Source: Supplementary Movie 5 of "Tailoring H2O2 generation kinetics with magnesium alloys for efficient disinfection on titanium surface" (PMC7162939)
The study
The authors join magnesium alloys to titanium so that H2O2 forms near the titanium surface, and use E. coli and transgenic zebrafish embryos to test what H2O2 solutions and the metal systems do to bacteria and to a living animal.

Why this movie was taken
It belongs to a series (Movies 1 to 6) of the beating heart in a control embryo and in embryos treated with 10, 20, 50, 100 or 200 µM H2O2. By file order this should be the 100 µM embryo; no label in the frames confirms the dose. Embryos were put in H2O2 at 6 hours post-fertilization (hpf), for 2 h according to the text, and filmed alive at 72 hpf. The line is Tg(cmlc2:EGFP): green fluorescence marks cardiac tissue. Single panel, 320 by 240 pixels, 132 frames, of which about 84 are distinct, so some repeat. Frame interval, scale and orientation are not given.

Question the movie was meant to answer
What do the shape and beating of the heart look like at 72 hpf in an embryo given this H2O2 treatment?

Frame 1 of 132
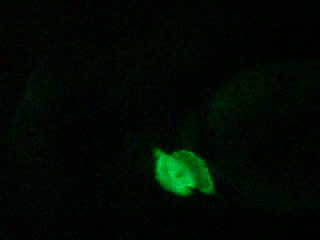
The heart of a living zebrafish embryo at 72 hpf pumps blood through two chambers in series. A thin-walled atrium collects venous blood and pushes it across the atrioventricular canal into a thicker ventricle, which ejects it through the outflow tract. In a normal heart, pacemaker cells at the venous inflow start each beat, and conduction slows at the canal so that the atrium empties before the ventricle contracts. The cmlc2 (myl7) promoter drives EGFP in cardiomyocytes, so the signal maps muscle; it does not report calcium, oxidative stress or blood. H2O2 was given from 6 hpf, during early gastrulation, before a heart tube exists. The movie therefore tests for lasting effects on heart formation and pumping, not an acute response.

This heart has formed two distinct, closely apposed chambers beneath the head and in front of the faint yolk. The brighter, compact one with a short spout pointing toward the head is probably the ventricle and its outflow end, its denser muscle giving more signal. The dimmer one on the yolk side, outlined by a thin wall, is probably the atrium. A ring of muscle with a small dark centre, where the two overlap, is probably the canal seen nearly end-on. Side-by-side chambers argue against an unlooped, string-like heart. The atrium is distended and the ventricle compact, which would fit the end of ventricular systole, but one frame cannot establish phase, rhythm or rate.

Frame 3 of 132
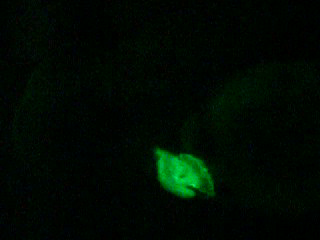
The two chambers are trading volume in opposite phase, as expected when an atrium loads a ventricle that then ejects. From the first frame, with the atrium distended and the ventricle compact, the atrium shrinks to a narrow rim while the ventricle lengthens toward it and its outflow side dims, probably because its wall is stretched around more blood. By the current frame the atrium has partly reopened and the ventricle is denser and narrowing again, fitting the start of ventricular systole as venous blood re-enters the atrium.

The bright ring with a dark centre moves toward the atrium during filling and back afterward, while the ventricle's free outer wall moves far less. The ventricle therefore gains most of its size on the canal side, as if the probable canal, with its muscle ring, is pulled by whichever chamber contracts.

Both chambers therefore contract, and this sequence suggests conduction from atrium to ventricle. So few samples cannot give rate, regularity or conduction delay, and time is not evenly sampled across these opening frames, so the speed of the collapse cannot be judged either.

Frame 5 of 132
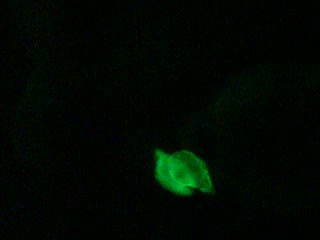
The ventricle finishes most of its contraction and begins to relax while the atrium refills, so the heart passes from ventricular systole into early diastole. The ventricle first shortens and tightens as the atrium's roof rises and its dim interior widens, which supports the earlier reading of ventricular systole. Venous return probably fills the atrium, perhaps helped by the ventricle pulling on the canal.

By the current frame, the ventricle's outer wall has moved slightly outward, probably because cardiomyocytes are lengthening as calcium is cleared from their cytoplasm. The heart and yolk both lose signal together at the start of this interval, so the overall dimming is a change in the recording and not loss of reporter or muscle. The atrium remains open, but its inflow-side tip has drawn up. That could be the first atrial shortening, starting near the presumed pacemaker region, although tilt or focus could do the same.

The probable canal ring hardly shifts, as expected when neither chamber dominates. Ventricular relaxation thus begins before the atrial roof falls, but one incomplete beat cannot reveal a rhythm defect.

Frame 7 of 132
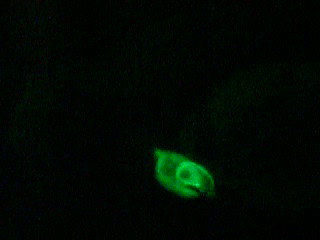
The atrium has now contracted and the ventricle has filled, completing the handover of blood that was only beginning in the last frame. The atrium's high roof has flattened and its muscle is denser next to the canal. The ventricle has broadened, with a dim interior opening beneath its outflow end, as expected when relaxed cardiomyocytes are stretched around incoming blood.

The probable canal ring has been drawn toward the atrium and its dark centre is sharper. This repeats its shift in the first filling and supports the view that atrial shortening pulls it. An open canal would fit, but the valve's endocardial leaflets are unlabelled, and tilt or focus could also sharpen the ring.

A dim pocket remains at the atrium's inflow end, so emptying may be incomplete there or refilling may have begun; the earlier idea that contraction started at that tip remains unproven. A second filling suggests that contraction recurs in both chambers, but not yet that the rhythm is regular.

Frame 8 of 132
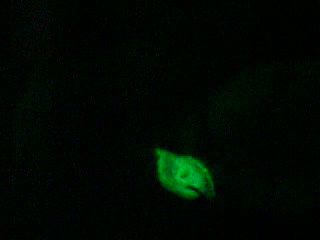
The heart has passed from filling into early ventricular systole, and the atrium has begun to refill. The depolarised ventricle is probably shortening as calcium enters its cardiomyocytes: its outer wall draws in slightly, and the dim interior beneath the outflow end narrows and brightens, as denser muscle around less blood would look. The atrium's roof rises into a dome again, leaving a notch against the ventricle, so venous blood is probably re-entering as the atrial muscle relaxes.

Refilling looks uneven, because the pocket at the inflow end shrinks to a slit along the outer wall while the roof rises. The heart may be turning as it contracts, laying different wall over that pocket.

The probable canal ring dims and its dark centre shrinks but hardly shifts, so the ventricle has not yet pulled it back. A narrowing canal would fit, but motion blur or focus could do this too, and valve closure cannot be seen. The atrium-then-ventricle order recurs; rate and regularity remain unknown.

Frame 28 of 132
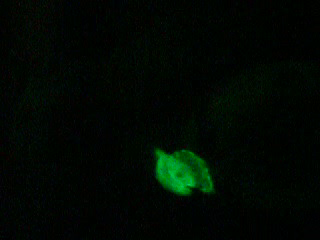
The heart keeps pumping in the same order nearly three beats later, and the current frame shows the ventricle at the turn from systole to relaxation with the atrium fully refilled. In the cycle ending here, the distended atrium collapses abruptly toward the canal and the ventricle broadens with it. The ventricle then tightens more gradually while the atrial roof rises back into a dome. The collapse takes about three frames and the return about five, which a brief atrial kick followed by longer ventricular ejection would explain.

The probable canal ring again follows whichever chamber shortens, which supports that reading. In the current frame the ventricle is still dense, but its outer wall has already moved back outward, and the atrium's inflow tip brightens and draws up, as it did before. The next atrial contraction may therefore be starting as the ventricle relaxes. The recurrence at this phase makes a random focus change less likely, but regular heart rotation could still produce it.

Neither chamber looks progressively dilated or weaker, so pumping appears stable over these beats. Without a frame interval, absolute rate remains unresolved.

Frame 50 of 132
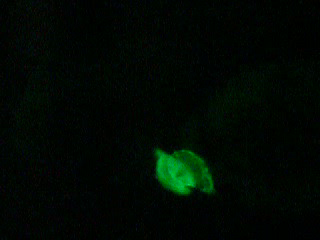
The heart's working state has not visibly changed over three more beats. The ventricle again ends its contraction compact beside a refilled, domed atrium, and both chambers keep nearly the same outlines as before. Blood is therefore probably not accumulating in either chamber, as would be expected if ejection weakened while venous return continued. Small differences around the canal, including its less distinct dark centre and a faint band inside the ventricle, are within the variation between phases of one beat.

The latest beat keeps the earlier asymmetry: the atrium empties abruptly and the ventricle swells, then the ventricle tightens more gradually as the atrium refills. Each of the three atrial contractions is followed by one ventricular contraction, so no beat is blocked at the canal in this stretch. The inflow tip brightens late in filling again, which fits a repeated movement but not specifically a pacemaker origin.

Any lasting H2O2 effect has not abolished coordinated pumping; a subtler change in rate or stroke volume remains possible.

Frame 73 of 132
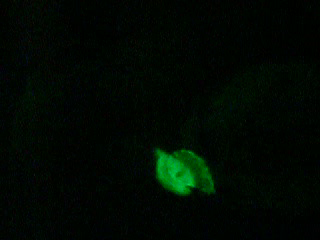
The heart's working state is essentially unchanged: the ventricle again ends up compact beside a refilled, domed atrium, with both at nearly the same size as several beats ago. This argues against progressive failure, in which a weakening ventricle would probably retain blood and enlarge.

The latest beat again runs from atrium to ventricle, as expected if the impulse still crosses the canal. The atrial roof drops, the ventricle swells around a dim interior, and then the ventricle tightens as the roof rises. Midway through atrial emptying the probable canal ring is smeared, as rapid movement would do, which supports a brief atrial kick. Ventricular tightening again takes longer than the atrial collapse, about half of the beat against about a quarter.

The atrium's inflow end again keeps a dim pocket after the roof falls. Some blood may remain there each beat, although a fold or tilt could look the same. This view alone cannot attribute it to H2O2.

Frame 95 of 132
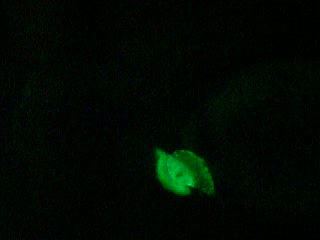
The heart's pumping state has not visibly changed over several more beats. The ventricle again ends systole compact beside a refilled, domed atrium, with little change in either chamber's outline. Sustained emptying and refilling at these sizes argue against progressive weakening within the movie, although stroke volume is not measured.

In the latest beat, the atrium's inflow-side wall draws up and brightens while its roof is still high, and the roof then collapses toward the canal as the ventricle fills. This order fits contraction spreading from the venous pole, but heart rotation remains possible. The ventricle then tightens and pulls the probable canal ring back as the atrium reopens, so this beat again reaches both chambers.

The faint dark band inside the compact ventricle may be a remaining sliver of lumen beside the outer wall, or a fold in the muscle. A similar band appeared earlier at this phase, so it is not evidence of new damage.

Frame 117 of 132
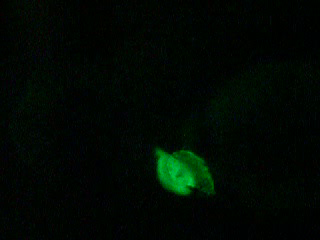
The heart's pumping state has not visibly changed: the ventricle again reaches late systole compact beside a refilled, domed atrium, with little difference in either chamber's size. Together with the earlier samples, this makes progressive dilation or loss of contractility unlikely during the movie.

In the latest beat, the atrium's inflow-side wall again draws up and brightens before the roof collapses and the ventricle opens around a dim interior. The ventricle then tightens as the atrium refills, so the impulse probably crossed the canal on this beat too.

Three atrial collapses, each followed by ventricular contraction, fill the 22 frames since the last view. That gives about 7.6 frames per beat, and no beat is skipped or added. Finding the heart near the same phase every 22 to 23 frames is what a steady pacemaker with this period would produce, because three beats fit that spacing. Without a time scale, the rate in beats per minute cannot be stated, and a mild H2O2 effect cannot be judged from this heart alone.

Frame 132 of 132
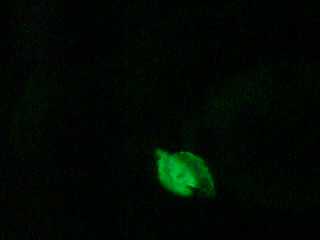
The heart ends the movie still pumping, now in mid-to-late ventricular systole: the ventricle is compact, while the atrium's roof is slightly lower than at its fully refilled height, so refilling is probably not complete. In the last full beat the atrium collapses toward the canal and the ventricle broadens around a dim interior. The ventricle then tightens as the atrium reopens, so activation probably still crosses the canal from atrium to ventricle. That beat spans roughly seven or eight frames, the same length as earlier ones, so the pacemaker has neither slowed nor sped up noticeably.

Across the movie, the heart keeps two apposed, contracting chambers without progressive dilation. If this is the 100 µM embryo, early H2O2 exposure did not prevent chamber formation or coordinated, regular beating. Absolute heart rate, stroke volume, valve function and pericardial swelling remain unassessed, and a mild effect would require comparison with the control.

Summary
The 72 hpf heart pumps with two muscular chambers in series, both marked by cmlc2:EGFP in cardiomyocytes. The probable atrium fills into a dome (frames 28, 95), then collapses toward the canal as the ventricle widens around a dim lumen (frame 7). The ventricle next tightens and ejects while the atrium refills. Collapse takes about a quarter of the beat and ventricular shortening about half. The ventricle's outer wall begins to move outward before the atrial roof falls, so relaxation starts first and the atrial kick completes filling. This order fits excitation starting at the venous pole, as in other zebrafish embryos [PMC3473062], and crossing the canal after a delay, which in zebrafish is present from 36 hpf [PMC8558220]. No electrical or calcium signal was recorded here.

The atrial roof collapses 18 times in 132 frames and the ventricle fills and tightens in alternation each time, with no dropped beat, which supports one-to-one conduction. After the first three frames, whose timing is disturbed in the same way in the control recording, one constant period of about 7.6 frames fits every beat. Scatter is about 0.3 frame, so the rhythm is regular at this sampling of about five images per beat. Both chambers keep their excursion through frame 132, so contraction did not visibly weaken.

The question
The heart has two distinct, side-by-side chambers, a probable outflow spout and a probable canal, which argues against an unlooped, string-like heart (frame 7). Beating is coordinated and regular. The control heart (Movie 1), with the same pattern of repeated frames, beats every 7.5 frames, practically the same; the 10 µM embryo (Movie 2) has 7.4. The last embryo of the series (Movie 6, probably 200 µM) beats every 9.35 frames, about a fifth slower than control. If the movies share a frame rate and this is the 100 µM embryo, its treatment prevented neither chamber formation nor normal-paced pumping in this animal. Each dose is one embryo, viewed at different angles, so this does not establish a dose effect or a threshold. Beats per minute cannot be given without a frame interval, and stroke volume, valve function and pericardial swelling were not assessed.

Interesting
First, the probable canal ring shuttles between chambers while the inflow and outflow ends stay nearly fixed (frames 7 and 28) and the heart's projected area varies by only about 3–4% around its mean. The chambers may thus exchange volume within a nearly constant outline, each contraction helping to stretch the other. I am fairly sure of the movement, less of its function. Fast light-sheet imaging with an endocardial reporter and blood-cell tracking could test this.

Second, the atrium keeps a dim pocket at its inflow end after its roof falls (frame 7). Blood may remain there, or the wall may fold or tilt. Confidence is low. Three-dimensional volumes with labelled red cells, compared with controls, would distinguish these.

Third, the inflow-side wall brightens and draws up before the roof collapses (frames 28 and 88). This could be contraction spreading from pacemaker tissue, or heart rotation. Confidence is low to moderate. Optical mapping with a cardiac calcium or voltage reporter, with motion suppressed by blebbistatin, would reveal the activation origin and canal delay.

